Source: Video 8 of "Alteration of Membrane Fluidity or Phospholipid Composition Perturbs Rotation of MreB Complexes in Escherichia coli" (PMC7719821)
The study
The authors image fluorescently tagged MreB, a bacterial actin that belongs to the peptidoglycan-synthesising Rod complex, in live Escherichia coli, and ask what influences its motion, including membrane lipids, temperature and growth conditions.

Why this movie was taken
It is probably one of a pair comparing wild-type cells (strain RU1558) grown in rich L medium or poorer M9 medium at 37°C; this one is probably the M9 culture. Green is MreB-msfGFP (sandwich fusion). Cells lie on an agarose pad with the objective heated to 37°C. Single fluorescence panel. The printed clock, read as min:s, runs from 00:00 to 01:59; about 13 distinct frames suggest roughly 10 s intervals. No scale bar is visible in the frames supplied.

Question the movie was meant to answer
How is the MreB signal distributed in these cells, and does it change position over about two minutes, and if so how?

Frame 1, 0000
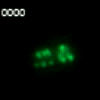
This E. coli cell carries MreB-msfGFP, a bacterial actin that polymerises into short antiparallel double filaments on the inner face of the cytoplasmic membrane (PMC4051119). From other work, MreB organises the Rod complex, in which RodA polymerises glycan strands and PBP2 crosslinks them into the side wall, with MreC, MreD and RodZ as partners. Wall synthesis itself, rather than MreB treadmilling, drives these filaments around the circumference, in E. coli at roughly 10-40 nm per second (PMC7089770), so new material is spread along the cylinder and the rod keeps its width. The experiment asks whether MreB patches relocate within two minutes at 37°C, probably in M9 medium. In earlier E. coli work, poorer medium barely changed patch speed but slightly lowered the fraction moving directionally (PMC5467245).

At the start, MreB forms discrete patches over a weaker, diffuse signal. That diffuse signal outlines a single rod-like body with a waist, about nine focus-widths long and four to five wide. If a focus is diffraction-limited this is only about 2 by 1 µm, so the two groups of patches are probably the two halves of one dividing cell, or a newborn pair end to end. In the dimmer half, one side wall (flank A) holds brighter, partly merged patches and the other (flank B) three dim, evenly separated foci. The brighter half has strong patches on both flanks and one near its outer pole, joined by fainter signal; the waist has little MreB. Each focus could contain several filaments. A single frame cannot show whether they move.

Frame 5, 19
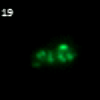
MreB is already redistributing on a ten-second scale, but unevenly among sites. The dimmer half changes first: by 9 s its middle flank B focus is lost and its outer flank A focus has fallen to less than half its brightness, while the brighter half keeps nearly all its signal. By 19 s, MreB next to the waist has become a band reaching from flank A toward flank B, and the dim focus near the outer pole stays put. A band across the short axis is what filaments on a circumferential path would look like.

In the brighter half, the flank A patch brightens by about a third and lengthens into a short bar along the flank as the signal beside it fades; the patch near the pole holds position but dims, and the flank B patch spreads slightly inward. Such local gain argues against bleaching alone and fits filaments converging, or growing by recruiting subunits. The bar lies along the cell rather than around it, so it is probably several filaments side by side. At 10-40 nm per second, Rod complexes would travel 100-400 nm in 10 s, about one blurred focus. Circumferential motion is therefore plausible, but movement out of focus or disassembly could also remove foci.

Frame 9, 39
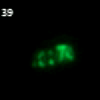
MreB keeps redistributing in both halves, and the most telling change is in the dimmer half. There, the band beside the waist lengthens toward flank B by 29 s, then resolves by 39 s into a compact, brighter focus on that flank and a faint remnant on flank A. This fits filaments carried across the cell's width by Rod-complex synthesis. Unequal growth and loss of separate filaments would look similar.

A second flank B focus appears by 29 s and strengthens by 39 s, near where the middle focus had vanished. That earlier loss therefore need not mean lasting disassembly: MreB may have returned into focus, or a new filament assembled there.

In the brighter half, the flank A bar stays bright while MreB signal fills the gaps to the other patches, first down the side facing the outer pole by 29 s, then by 39 s as a streak across the short axis to flank B. Probably several filaments now overlap in projection; a continuous MreB cable cannot be inferred at this resolution.

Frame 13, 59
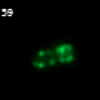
MreB in the brighter half is separating back into discrete patches, which supports several short filaments that briefly overlapped over one continuous cable. By 49 s the streak across the short axis has gathered into a patch near the midline; by 59 s a dim gap divides the flank A bar from a weaker patch on flank B. The bar itself has contracted into a compact bright patch slightly nearer the midline, with a fainter arc beside it on the polar side. If the midline patch is the one now on flank B, it moved about three-quarters of a focus-width in 10 s, near 20 nm per second, which fits circumferential transport by wall synthesis. It also lost about a third of its brightness, so disassembly with separate growth could look the same.

In the dimmer half, the elongated flank A patch stays oblique at 49 s, then becomes a compact, brighter focus. Filaments converging, or one turning edge-on along the side wall, could do this. The recovered flank B focus persists and sharpens, while the focus left by the bridging band fades and its remnant on flank A nearly disappears. Gains beside losses again rule out bleaching as the sole cause.

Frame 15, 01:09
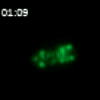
MreB rearranges across the width of both halves over these 10 s, as expected if Rod complexes are drawing filaments around the circumference. In the dimmer half, the compact flank A focus stretches toward flank B. The focus near the outer pole on flank B is replaced by one about a focus-width nearer the midline. If these are the same filament, the step is about 20-25 nm per second and fits reported speeds, but loss and new assembly could mimic it. The neighbouring recovered flank B focus stays put, so motion is not uniform.

In the brighter half, MreB again bridges the gap that opened by 59 s, as a bar across the short axis, while the arc condenses into a focus at the corner between flank A and the pole. The patch nearest the other corner stays where it has been. Such repeated joining and splitting suits short filaments passing in projection, alongside others that hold their site.

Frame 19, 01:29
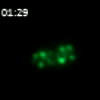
MreB in the brighter half gathers on flank B, where several filaments probably converge. By 01:19 the bar across the short axis has become a U whose two arms meet at that flank, and the signal there has risen by about a quarter. By 01:29 the arms have gone and the flank signal has tightened into one compact focus. This last step is mainly contraction: the focus region gains almost nothing while the half loses about a tenth of its signal, so MreB from the arms has probably largely dispersed, disassembled or left focus. A separate focus remains on flank A, and the one at the polar corner dims by about a third. Two arms suggest at least two filaments.

In the dimmer half, the focus near the outer pole that had stepped toward the midline shifts another half focus-width the same way by 01:19, again compatible with Rod-complex transport, then stops. Movement and arrest at one site fit other work in E. coli, where bound PBP2 molecules switch between persistent motion and immobility (PMC7089770). Its flank B neighbour barely moves, and the flank A focus that had stretched across the width becomes compact again, so that stretch did not lead to a full crossing.

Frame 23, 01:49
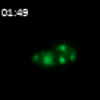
MreB in the dimmer half changes most: by 01:39 the compact foci on opposite flanks give way to mottled signal across the cell's width, and by 01:49 this gathers into one broad patch about a focus-width closer to the waist. The patch region gains about half again in signal while the old foci fade, yet the half's total changes by less than a tenth, which fits redistribution within it. Foci elsewhere largely hold position, so drift of the whole cell cannot explain it. The patch is wider than a single focus, suggesting several unresolved filaments or MreB slightly out of focus. It lies where faint signal existed at 01:29, so new assembly or recruitment could contribute. The shift is partly along the cell, so circumferential Rod-complex motion alone explains it poorly.

The focus near the outer pole slips back by just under half a focus-width at 01:39 and then holds, so it is not a filament advancing steadily in one direction.

In the brighter half, the flank B focus is tightest and brightest at 01:39, then loses about a quarter of its peak and broadens slightly by 01:49, while the flank A focus brightens only in that second interval. The corner focus first merges into an arc along the pole, then fades, leaving the focus nearest flank B. This fits filament passage along the curved end or local turnover.

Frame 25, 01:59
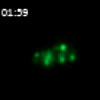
MreB in the dimmer half spreads back across the cell's short axis. The broad patch at 01:49 becomes a slightly oblique band that is brighter at its flank B end, which supports several unresolved filaments rather than one large structure. Its orientation fits MreB on circumferential Rod-complex paths, though refocusing could also sharpen it.

The focus near the outer pole shifts about half a focus-width toward flank A, roughly 10-15 nm per second if the focus is diffraction-limited. That fits wall synthesis carrying a filament, but its earlier stall and slip back mean its motion is not steady.

In the brighter half, the flank A focus brightens by more than a third while the flank B one dims and extends a faint tail toward it, so MreB may be moving between flanks, or each site may be gaining and losing subunits independently. The focus near the outer pole stays.

Over two minutes, MreB remains in patches. Some shift, join and split, often across the cell, while others keep their place and change mainly in brightness. Ten-second sampling cannot fully separate transport from turnover.

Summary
MreB forms short membrane-bound filaments that, in other work, guide the Rod complex; side-wall synthesis by RodA and PBP2 drives them around the cell, helping maintain rod shape. Here, the diffuse signal outlines one waisted body, probably a dividing cell or newborn pair, with a dimmer and a brighter half. MreB remains in discrete patches while their arrangement changes. At 0 s the dimmer half has foci along both flanks. By 39 s a band across it has resolved into a focus on flank B, while signal in the brighter half has spread between its patches, including a streak across the short axis. These separate by 59 s and rejoin by 01:09. By 01:29 flank B of the brighter half holds a compact, intense focus, which brightens locally by 01:19 and then mainly tightens; by 01:59 flank A is brighter. In the dimmer half, MreB leaves its opposing foci from 01:39 and forms an oblique band across the cell by 01:59. Total signal falls by only about a quarter, and local gains alongside losses exclude bleaching as the only cause. Filament transport, assembly, disassembly and focus changes could all contribute.

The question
MreB is patchy, with weaker signal between foci and least at the waist, and its distribution changes within about 10-20 s: the correlation between patterns drops from about 0.8 at 10 s to below 0.5 at 30 s. Many changes run across the short axis: the band resolving by 39 s, the bar at 01:09 giving way to a flank focus at 01:29, and the band at 01:59. Candidate steps of half to one focus-width in 10 s would match the 10-40 nm per second reported for Rod complexes (PMC7089770), if foci are diffraction-limited. Other foci barely move, and the shift at 01:49 is partly along the cell. A mixture is expected, since only about a third of E. coli MreB patches move directionally even in rich medium (PMC5467245). The movie therefore answers clearly that MreB is patchy and changes position, but only partly how; ten-second sampling and no scale bar prevent firm tracking. One movie cannot establish an effect of medium.

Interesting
First, MreB near the outer pole of the brighter half forms a focus in every distinct frame, wandering by only about half a focus-width. It could be a stalled filament or a repeatedly occupied site. Persistence of signal is certain; identity is not. Faster TIRF imaging with photobleaching of that focus would separate these.

Second, MreB on both flanks of the brighter half keeps returning to about the same position along the cell from 0 s to 01:59, although which flank is brighter changes. Filaments may share a circumferential path. I am confident of the pattern, less of the cause. Single-particle tracking with a membrane marker, with and without mecillinam to inhibit PBP2, would test transport.

Third, the waist stays poor in MreB throughout, with at most about 40% of the signal of the brighter half's richest cross-section. In other work MreB goes to the division site in an FtsZ-dependent way (PMC6946637), so this may be a late constriction that MreB has left, or two daughters already separated; the narrower waist also holds less membrane. Confidence in the gap is high, in the cause low. Imaging with a membrane dye and FtsZ or ZapA would decide.

